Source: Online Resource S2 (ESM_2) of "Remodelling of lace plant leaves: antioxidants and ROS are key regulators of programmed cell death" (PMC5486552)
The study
The authors use whole-plant treatments, live imaging, staining and protein assays to ask whether antioxidants and reactive oxygen species (ROS) take part in the developmental programmed cell death (PCD) that makes holes in leaves of the aquatic lace plant, Aponogeton madagascariensis.

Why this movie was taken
It compares treatments at the cell level, as a closer view of the PCD gradient; a companion movie shows entire areoles, the areas between veins. Detached window stage leaves, the stage when PCD is under way, were filmed by colour light microscopy with no added marker. Red-brown colour is natural anthocyanin, kept by non-PCD cells nearer the veins; cells further in, already without it, are in the PCD area. Four labelled panels: control (top left), antioxidants (400 µg/ml ascorbic acid + 200 µg/ml cysteine, top right), 1 mM H2O2 (bottom left), 5 mM H2O2 (bottom right). Time is printed in hours, T0 to T120. Leaves were recorded 12 h daily, remounted every 6 h and kept dark overnight, so jumps are possible. Scale bar 50 µm.

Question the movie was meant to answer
How do cells along the gradient change over time, and does timing or pattern differ between treatments?

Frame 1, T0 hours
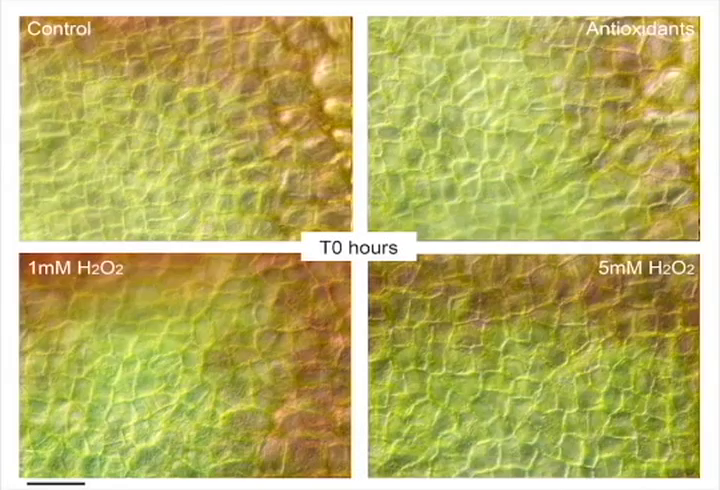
The lace plant leaf is caught partway through sculpting a hole. Within each areole, death starts at the centre and spreads outward, normally stopping a few cell layers short of the veins, so one field holds cells at successive stages. Cells near the veins keep anthocyanin, a vacuolar pigment with antioxidant capacity. Cells further in have already lost it but, from other work on this plant, go on to lose chlorophyll before the tonoplast ruptures, the protoplast collapses and the wall breaks down.

The experiment shifts the redox balance across this gradient. Ascorbate and cysteine should scavenge ROS or support the glutathione pool; added H2O2 could act as a death signal or, at higher dose, as a general oxidant that injures even cells normally spared.

At T0 all four leaves show the gradient: anthocyanin-bearing cells border an inner field whose colour now comes mainly from chlorophyll. That inner tissue is committed to PCD by position, yet its cells still fit together in an unbroken wall mosaic, with no obvious collapsed protoplasts or gap. The boundary is graded, with intermediate cells between. The inner cells look somewhat paler in the antioxidant leaf than in the 5 mM leaf, possibly from differences in stage or lighting, so each leaf is best judged against its own start.

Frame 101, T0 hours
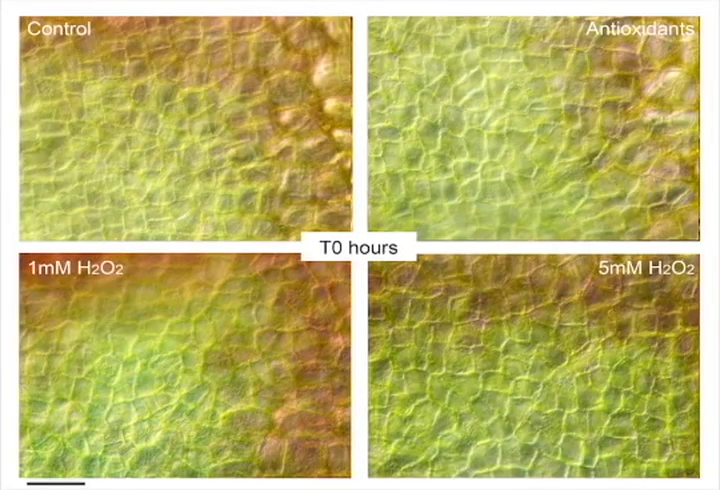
None of the four leaves has visibly moved along the death programme. The same cells keep their anthocyanin beside the same chlorophyll-coloured neighbours, the boundary between them has not shifted, and no protoplast has pulled away from its wall, even in 5 mM H2O2.

The printed time is still T0, so little or no biological time may have passed. The stillness therefore serves as a baseline and cannot show that the cells tolerate peroxide or that antioxidants delay death. Any early redox response, such as catalase and peroxidases breaking down H2O2 or changes in the glutathione pool, would in any case be invisible without a marker. This view can reveal only later consequences: pigment loss, chloroplast breakdown and protoplast collapse.

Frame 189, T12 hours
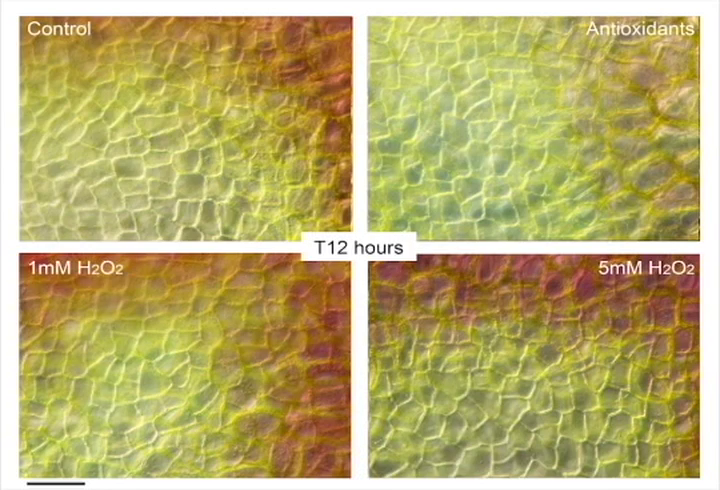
The inner cells of the control leaf are now dismantling their chloroplasts while still structurally whole. Towards the areole centre they have become much paler and more transparent, whereas cells nearer the veins keep chlorophyll, so a second step of the gradient, chlorophyll loss, now follows anthocyanin loss. Both peroxide leaves show a similar but less complete fading, clearest in the innermost 5 mM cells. The antioxidant leaf keeps much of its inner chlorophyll tint, which fits slower progress but does not yet prove it. In all four, walls remain continuous and no protoplast has obviously collapsed, so pigment breakdown comes first.

Near the veins, anthocyanin looks stronger in the control and both peroxide leaves, but not in the antioxidant leaf. Spared cells may be accumulating it, perhaps less so when scavengers are supplied. However, focus, framing and colour balance changed with remounting, so neither pigment amounts nor boundary movement can be measured cell by cell.

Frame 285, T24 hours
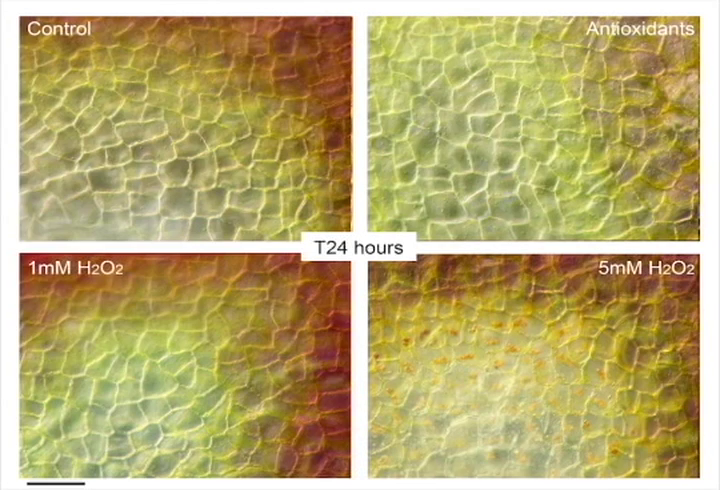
The leaf in 5 mM H2O2 has jumped far ahead in its breakdown. Its inner cells have lost most of their remaining chlorophyll, their wall outlines have become faint, and many now hold small pigmented clumps, typically about 6 µm across in cells of 20 to 25 µm. That is small for a whole shrunken protoplast, so they are probably aggregated plastids with discoloured pigment. In ordinary lace plant PCD, chloroplasts and mitochondria also gather into irregular aggregates in the vacuole (PMC3466136), so clumping alone cannot separate hastened PCD from general oxidative death. The speed probably reflects a dose beyond what catalase and peroxidases can clear. Anthocyanin near the veins looks browner, but focus and lighting could do this. The change fell in an unrecorded gap, so its order is unknown.

The control's innermost cells continue to clear while cells nearer the veins keep their pigment; in the companion view of the whole areole, the very centre is already hazy and buckled. The antioxidant leaf's inner cells have paled modestly but remain intact. The 1 mM leaf still holds chlorophyll and strong anthocyanin, so the lower dose shows no acceleration.

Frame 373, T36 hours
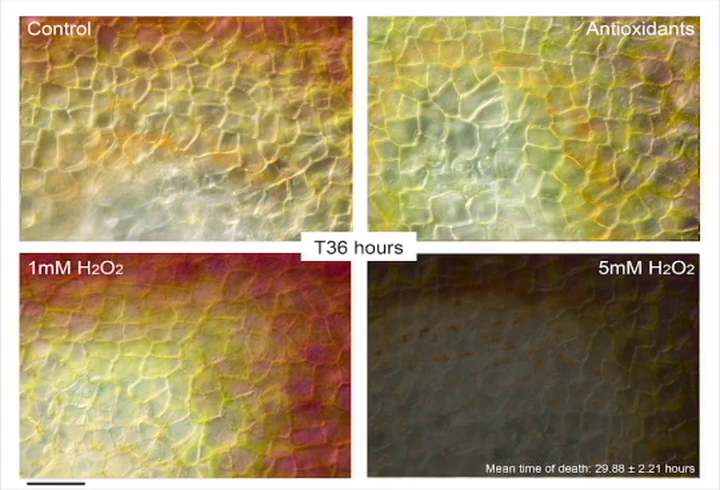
The control leaf now seems to be passing from pigment loss to cell collapse across a wider centre. Its innermost cells have lost almost all chlorophyll and their walls look crumpled, as expected if tonoplast rupture has removed the turgor that held them taut, although rupture itself is not visible and focus also softens here. Orange-tinted cells edge this zone, perhaps because carotenoids or oxidised phenolics remain as chlorophyll goes, and cells beyond stay intact.

The antioxidant leaf has a smaller clear patch whose edge cells keep firm walls, while several central cells already show disordered contents and broken outlines. Scavengers have therefore not stopped clearing, though they may delay collapse. In 1 mM H2O2, inner cells have paled but mostly stay outlined, and cells near the veins hold strong anthocyanin, again without acceleration.

In 5 mM H2O2 the mean time of death is given as 29.88 ± 2.21 h, probably meaning the PCD cells, since recording ran until all of these had died; the dimming is editorial. Many clumps remain in place in an almost colourless inner field, fitting death without tissue removal. Brownish anthocyanin persists near the veins, as expected of cells outside the PCD zone, so it says little about when the inner cells died.

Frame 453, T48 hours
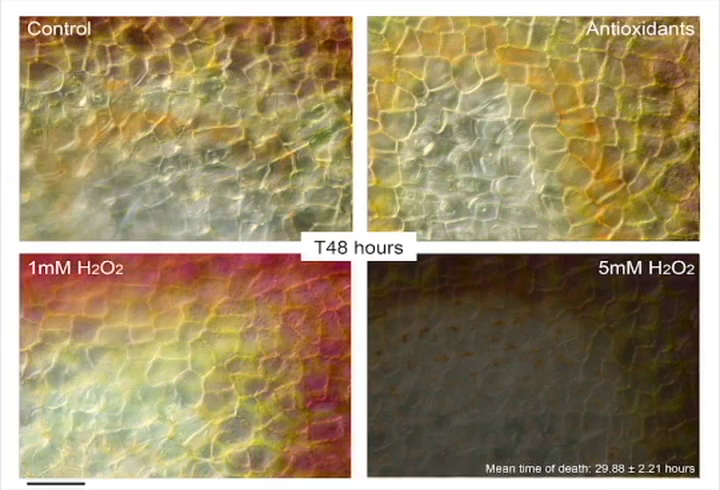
Death in the control leaf has moved outward past the orange-tinted cells, which stayed in place while neighbours on their vein side lost chlorophyll and their walls buckled. The orange tint is therefore not a front moving with the collapse; it probably marks carotenoids or oxidised phenolics left in particular cells. Anthocyanin near the veins has also dulled, perhaps because the detached leaf is failing beyond its normal PCD zone, though framing and lighting changed too.

The antioxidant leaf's innermost cells now have widely crumpled walls and disordered contents, fitting turgor loss after tonoplast rupture. Scavengers have thus not prevented collapse; they may have postponed it, although a younger starting stage could give the same lag. The damage stays within a patch bordered by firm, increasingly orange cells.

In 1 mM H2O2, the inner cells have become nearly colourless and some central outlines are softening, while cells near the veins keep vivid anthocyanin. This leaf now looks the least advanced of the three still followed, perhaps because its antioxidant enzymes cope with this dose. These changes fell in the unrecorded night, and the 5 mM panel repeats its last picture, so it adds no information.

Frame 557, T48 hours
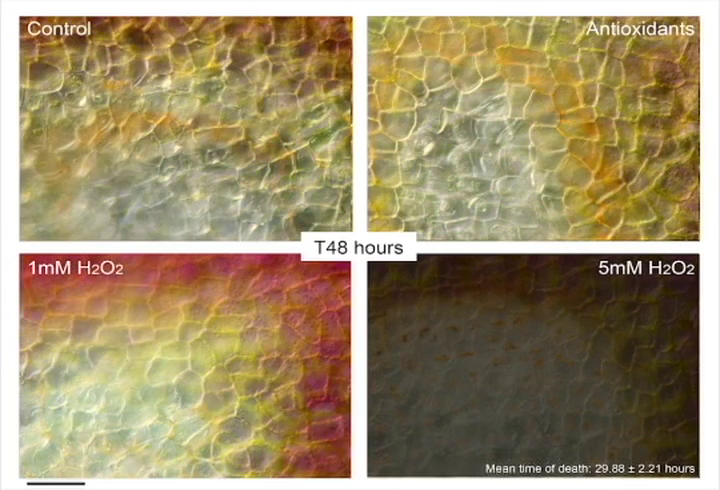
None of the four leaves visibly advances here. In the control, the collapsed inner cells, the orange-tinted cells and the pigmented neighbours nearer the veins keep the same outlines and tint. In the antioxidant leaf, the crumpled patch gains no new cells from its firm orange border. The 1 mM H2O2 cells neither fade further nor lose their anthocyanin.

The same T48 view is being held, so probably no biological time has passed. The stillness therefore cannot show that death has reached its normal limit near the veins, that 1 mM peroxide is being tolerated, or that the contrasts between leaves are stable. What can be compared is the state at this single time: widespread inner buckling in the control and antioxidant leaves, against paler but mostly outlined cells in 1 mM.

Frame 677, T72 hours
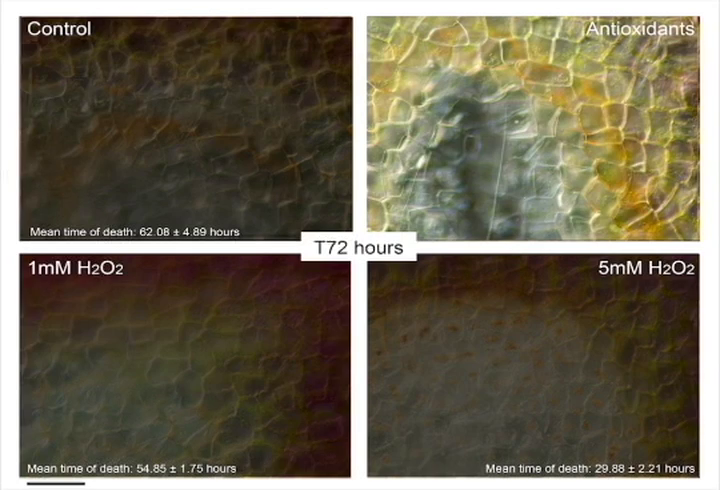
The antioxidant leaf is the only one whose PCD cells are not yet reported dead, and its PCD zone has moved from crumpled cells towards loss of tissue integrity. At the areole centre, cells that were still outlined at T48 have merged into a sunken, disordered patch, with a straight line that may be a fold or an early tear. Turgor loss followed by wall weakening could explain this, but no open hole is certain. Collapse has deepened more than it has spread: clear, mostly outlined cells and firm orange-tinted cells still border the patch. In the companion view of the whole areole, the same border cells on opposite sides of the patch lie about 14% farther apart than at T48, against about 10% for the veins, so the weakened centre may be giving way as the tissue widens. The change fell in an unrecorded gap.

The other panels are dimmed and show no clear further step: 5 mM and 1 mM repeat their last views, and the control shows the same orange cells among the same buckled walls. Mean death times are 62.08 ± 4.89 h for control and 54.85 ± 1.75 h for 1 mM H2O2, probably for PCD cells. The vivid anthocyanin in 1 mM lay in cells nearer the veins, so it was no guide to survival of the PCD cells.

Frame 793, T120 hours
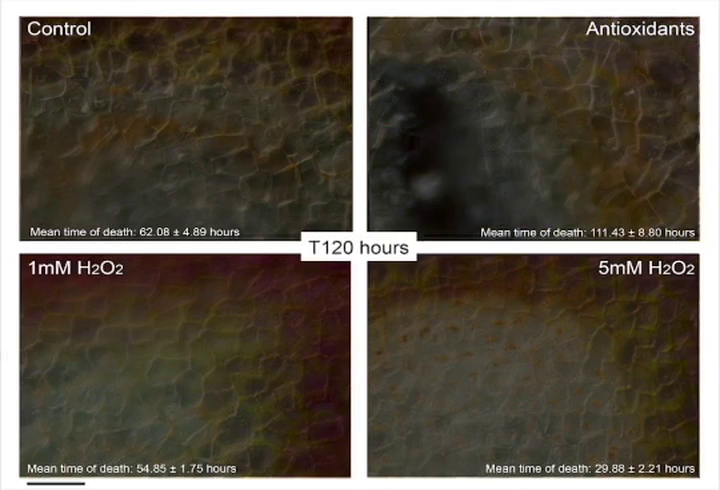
The antioxidant leaf's PCD cells are now reported dead as well, after its PCD zone went from collapse to deep disorganisation. By T96 the areole centre had become a dark, sunken trough with bright, refractile fragments, probably wall and protoplast remains. Clear cells beside it were crumpled but still outlined. In ordinary lace plant PCD, walls fade almost completely within 24 h of plasma membrane collapse (PMC3466136), so the outlines persisting here may mean slower wall loss. Darkness and defocus cannot prove a hole. The straight line I flagged as a possible early tear has not opened; the trough lies beside it, so a fold or stretched wall is likelier.

Orange-tinted cells still border the zone at T96, some paling, so damage remained graded rather than sweeping the field. The final decline fell largely unseen before T120, when the panel is dimmed by editing.

Mean death time is 111.43 ± 8.80 h, against 62.08 h in control. Scavengers therefore probably slow ROS-dependent death without stopping it, and the highest peroxide dose hastens it. They may also prolong survival of detached tissue generally, so these times alone do not isolate developmental PCD.

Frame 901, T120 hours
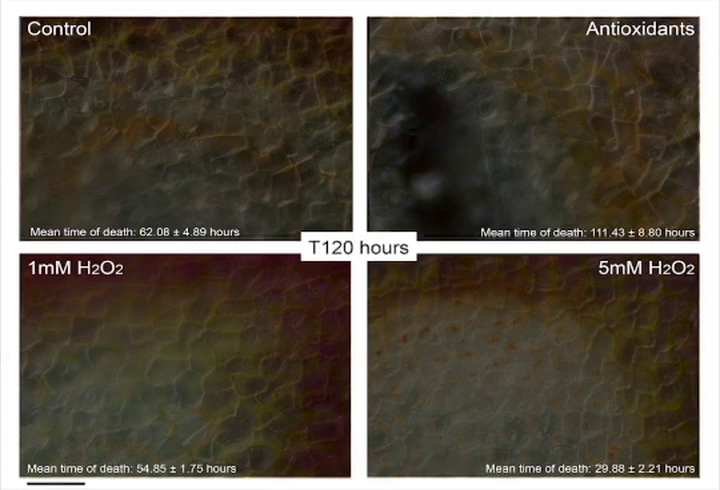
No leaf advances here: PCD cells in all four are reported dead, each panel holds its last, dimmed image, and the printed time stays at T120. The stillness therefore says nothing about whether the walls go on degrading after death.

The end states do differ in kind. The control and antioxidant leaves finish with crumpled inner cells, and the antioxidant leaf with a sunken trough. The 1 mM cells remain mostly outlined, with strong anthocyanin near the veins, and the 5 mM cells keep faint outlines around pigmented clumps, without wholesale buckling. Peroxide may thus have killed cells before the slower wall-dismantling steps of PCD could run, rather than simply speeding up the whole programme. Earlier death also left less time to record those steps.

Death does not simply come sooner with any peroxide: 5 mM is clearly earlier, but 1 mM (54.85 ± 1.75 h) is only slightly ahead of control (62.08 ± 4.89 h), perhaps within leaf-to-leaf variation.

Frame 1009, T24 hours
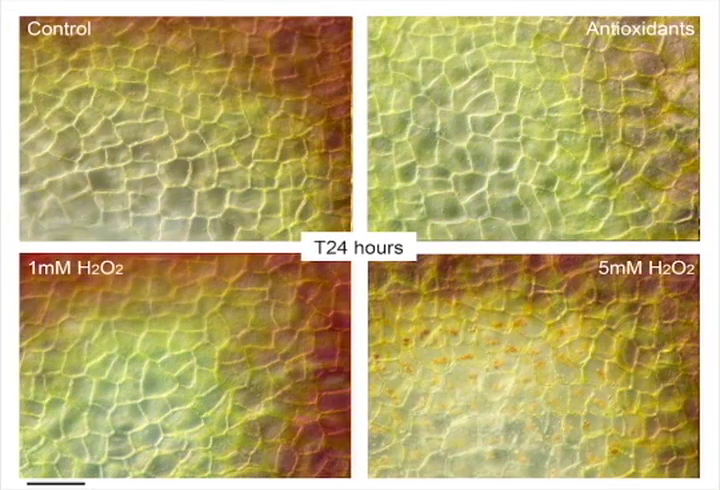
The leaves have not recovered: the movie has restarted, and the clock has returned to T0 and run on to T24, so these are the same early stages seen again. Set against the end states, T24 shows where each fate began. In the antioxidant leaf, the cells that will become the sunken trough are still taut, closely fitted and faintly green, so their collapse came well after pigment loss began. The control has little of its later orange tint, which supports a residue that appears or is unmasked as chlorophyll goes.

In 5 mM H2O2, pigmented clumps already sit much where they remain in the final image, so the main cellular damage was probably done by T24, after cells still looked intact at T12. What is missing from the final image is the residual yellow of the inner cells. Their walls are already faint at T24, perhaps from lost turgor and optical contrast, so wall breakdown cannot be judged.

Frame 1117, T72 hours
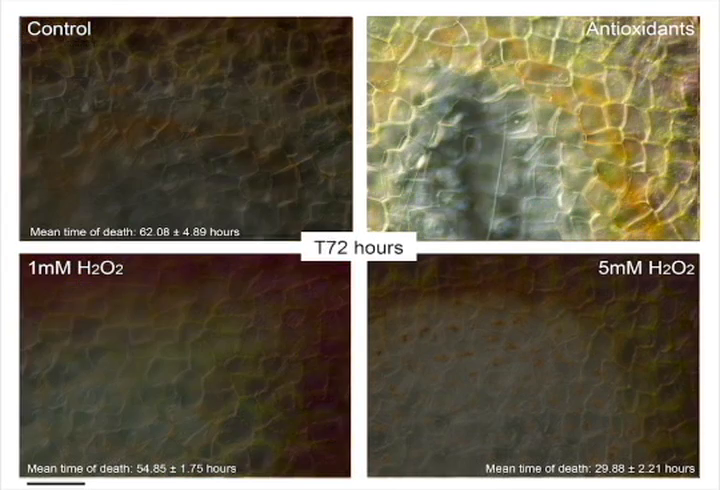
This second pass through T24–T72 lets the same antioxidant-treated cells be followed. Their inner field is taut and faintly green at T24 and loses its chlorophyll by T36, setting a clear patch whose edge then takes in few new cells. Inside it, a few cells already have disordered contents at T36, walls crumple widely by T48, and by T72 the centre is a sunken, disordered trough. Pigment loss thus seems to mark out the cells that later collapse, as expected if plastids are dismantled before tonoplast rupture and wall weakening, although the two steps overlap.

The orange-tinted cells along this edge stay firm throughout, their tint strongest near T48 and partly faded by T72. In the companion view of the whole areole they form a complete ring around the patch and remain the same cells, carried outward as the tissue widens. In the control, similar cells were overtaken between T36 and T48 as neighbours on their vein side cleared and buckled. Scavengers may therefore limit the outward spread of death as well as its pace, although one leaf per treatment cannot establish this.

By T72 the other three panels are dimmed, so their final steps remain unseen.

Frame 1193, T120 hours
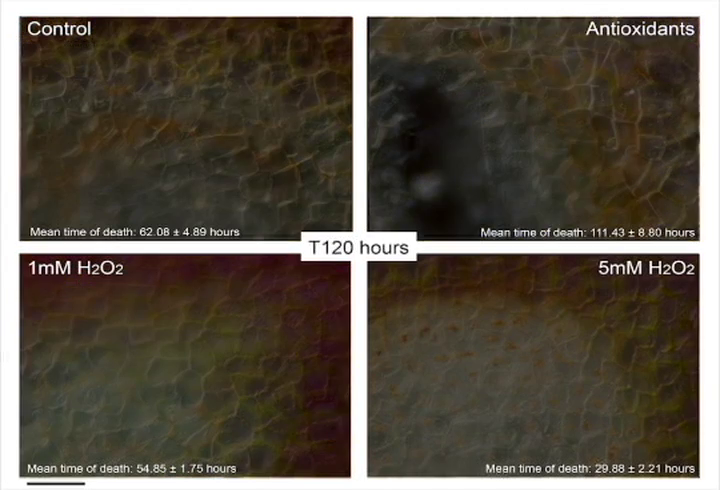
The antioxidant-treated leaf finishes the end phase of PCD cell by cell. By T96 one cleared cell beside the trough holds a compact, granular, rounded body within a wall that is still outlined. It is probably a protoplast shrunken after tonoplast rupture, suggesting that contents collapse before the wall gives way. In the trough, a small walled cell already outlined at T72 has become a dark box; this may be a local perforation or condensed residue, and defocus prevents a choice.

The orange-tinted cells still border the cleared patch at T96, its edge having taken in few new cells, so spread had nearly stalled while the centre broke down. Border cells on opposite sides of the patch have moved apart slightly more than the veins have, as expected if the weakened centre yields. At T120 the border cells keep traceable, unbuckled walls under the dimming, so the tissue nearer the veins shows no clear collapse when the PCD cells are reported dead. The change to T120 falls between recordings, and the other panels add nothing.

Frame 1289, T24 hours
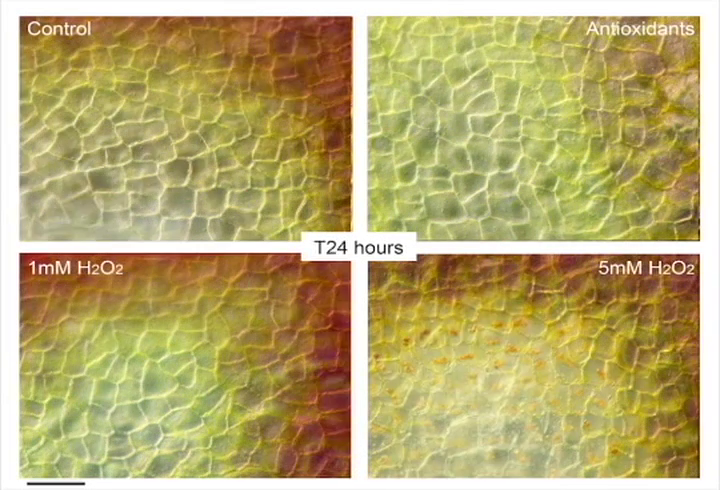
The movie has restarted again, so this replay of T0 to T24 shows early decline and not recovery. Under 5 mM H2O2, cell failure follows a lag: at T12 the inner cells have only paled, with crisp walls and no clumps, yet by T24 the field is yellowish, outlines are faint and clumps have formed. Green fades before yellow, perhaps because chlorophyll goes before carotenoids. The clumps are densest toward the anthocyanin border, perhaps because these cells still had more plastid material to aggregate; in ordinary PCD, aggregates are instead most prominent in late-stage cells (PMC3466136). Clearance enzymes may have held until T12 and then failed, though the switch itself was unrecorded.

Near the veins, the 5 mM cells go from brownish to vivid magenta at T12 and back to brown. At T12 rounded pigmented cells beneath the surface mosaic are in focus, and anthocyanin lies in the vacuoles of the underlying mesophyll (PMC4302576), so focal depth may explain the shift better than injury, vacuolar pH or oxidation. Anthocyanin colour deepens through T24 in the control and 1 mM leaves, but much less with antioxidants, which would fit a ROS-linked rise in pigment if lighting was comparable.

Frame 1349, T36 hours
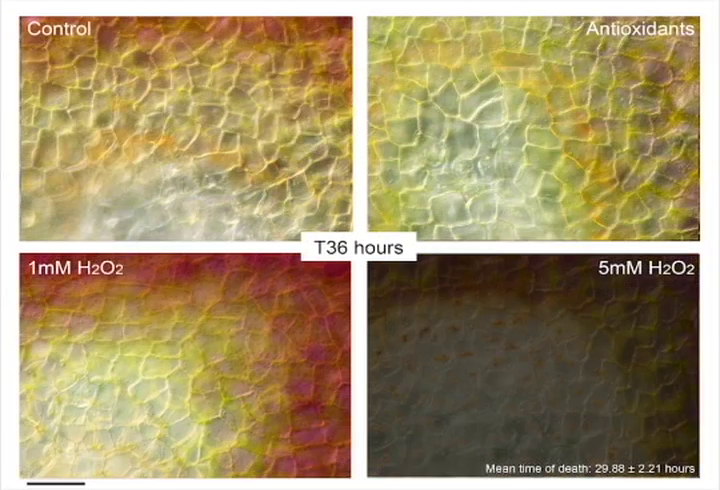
Clearing sharpens into a defined PCD zone in both leaves without added peroxide. Control cells at the areole centre become nearly colourless with crumpled walls, while the antioxidant-treated centre forms a smaller clear patch: in the companion view of whole areoles, about 105 µm across against about 230 µm in control. Orange-tinted cells appear at the edge of both zones over this same interval, and as a complete ring in the antioxidant areole, but not in 1 mM H2O2. The tint therefore tracks the boundary of clearing and may mark oxidised phenolics or carotenoids in stressed border cells. A few cleared antioxidant-treated cells already hold rounded, irregular contents, so internal disorganisation begins before most walls crumple.

The 1 mM inner cells yellow and pale but keep faint outlines, as cells near the veins turn from red-brown to magenta. Loss of chlorophyll overlying the anthocyanin is the simplest explanation, though added pigment, a rise in vacuolar pH or lighting could contribute. In 5 mM H2O2 the PCD cells are reported dead, their clumps in place, with a rusty band now along part of the border of the cleared field. The intermediate steps are not shown.

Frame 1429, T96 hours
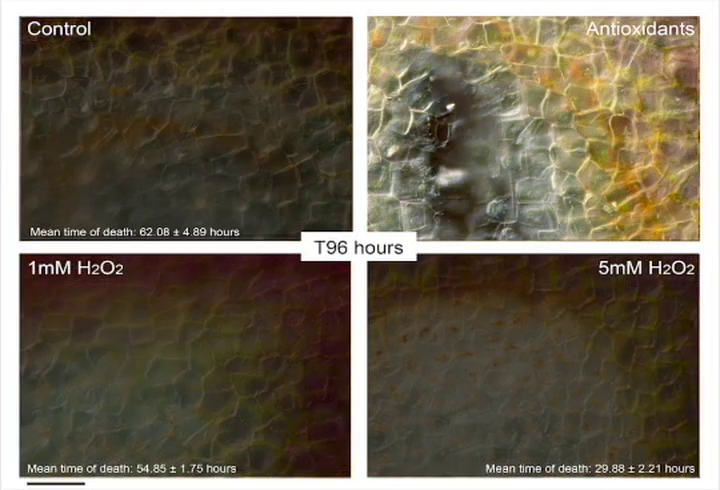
In the antioxidant-treated leaf, death deepens at the areole centre while its border changes little. The outer cleared cells still have firm walls at T36; the central ones crumple by T48, sink by T72 and form a dark trough with refractile debris by T96, probably as wall weakening follows turgor loss. Between the trough and the orange-tinted cells, cells lose their last green tint but stay outlined, so pigment loss continues inside an almost fixed boundary. The companion view shows the orange cells encircling the whole patch, so resistance is not confined to one side.

The orange cells also come to sit farther from the centre. Matched cell by cell in the companion, they are largely the same cells, and those on opposite sides are about 20% farther apart at T96 than at T48, while the flanking veins are about 13% farther apart. Much of the shift is therefore widening of the areole, with extra yielding at its weakened centre, where living border tissue may be recoiling.

In 1 mM H2O2, inner cells clear by T48 without the control's widespread buckling; this leaf and the control are dimmed as dead by T72, their final steps unrecorded.

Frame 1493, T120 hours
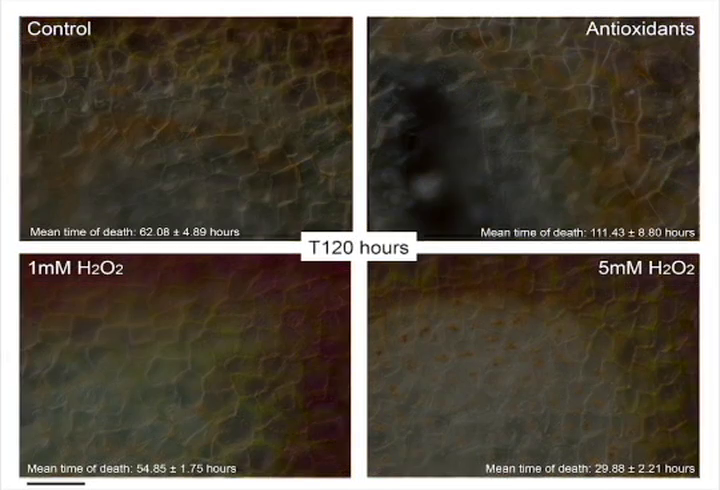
The antioxidant-treated leaf's PCD cells go from localised breakdown to reported death, in one unrecorded step between T96 and T120. At T96 the cells around the trough were sharply outlined; at T120 the trough has lost much of its detail here. The upper refractile fragment and the rounded body are no longer distinct, but the dark box, the straight line and one blurred bright remnant can still be made out. In the companion view at T120, focused differently, cells flanking the trough remain clearly outlined, so the missing detail is mostly defocus and their walls have not been dismantled. An open perforation remains unproven.

The border walls also remain traceable and the orange tint persists beneath the dimming, so the tissue nearer the veins shows no visible step that would mark its death. Antioxidants therefore appear to have delayed death of the PCD cells while leaving the border standing. The other three panels add no information.

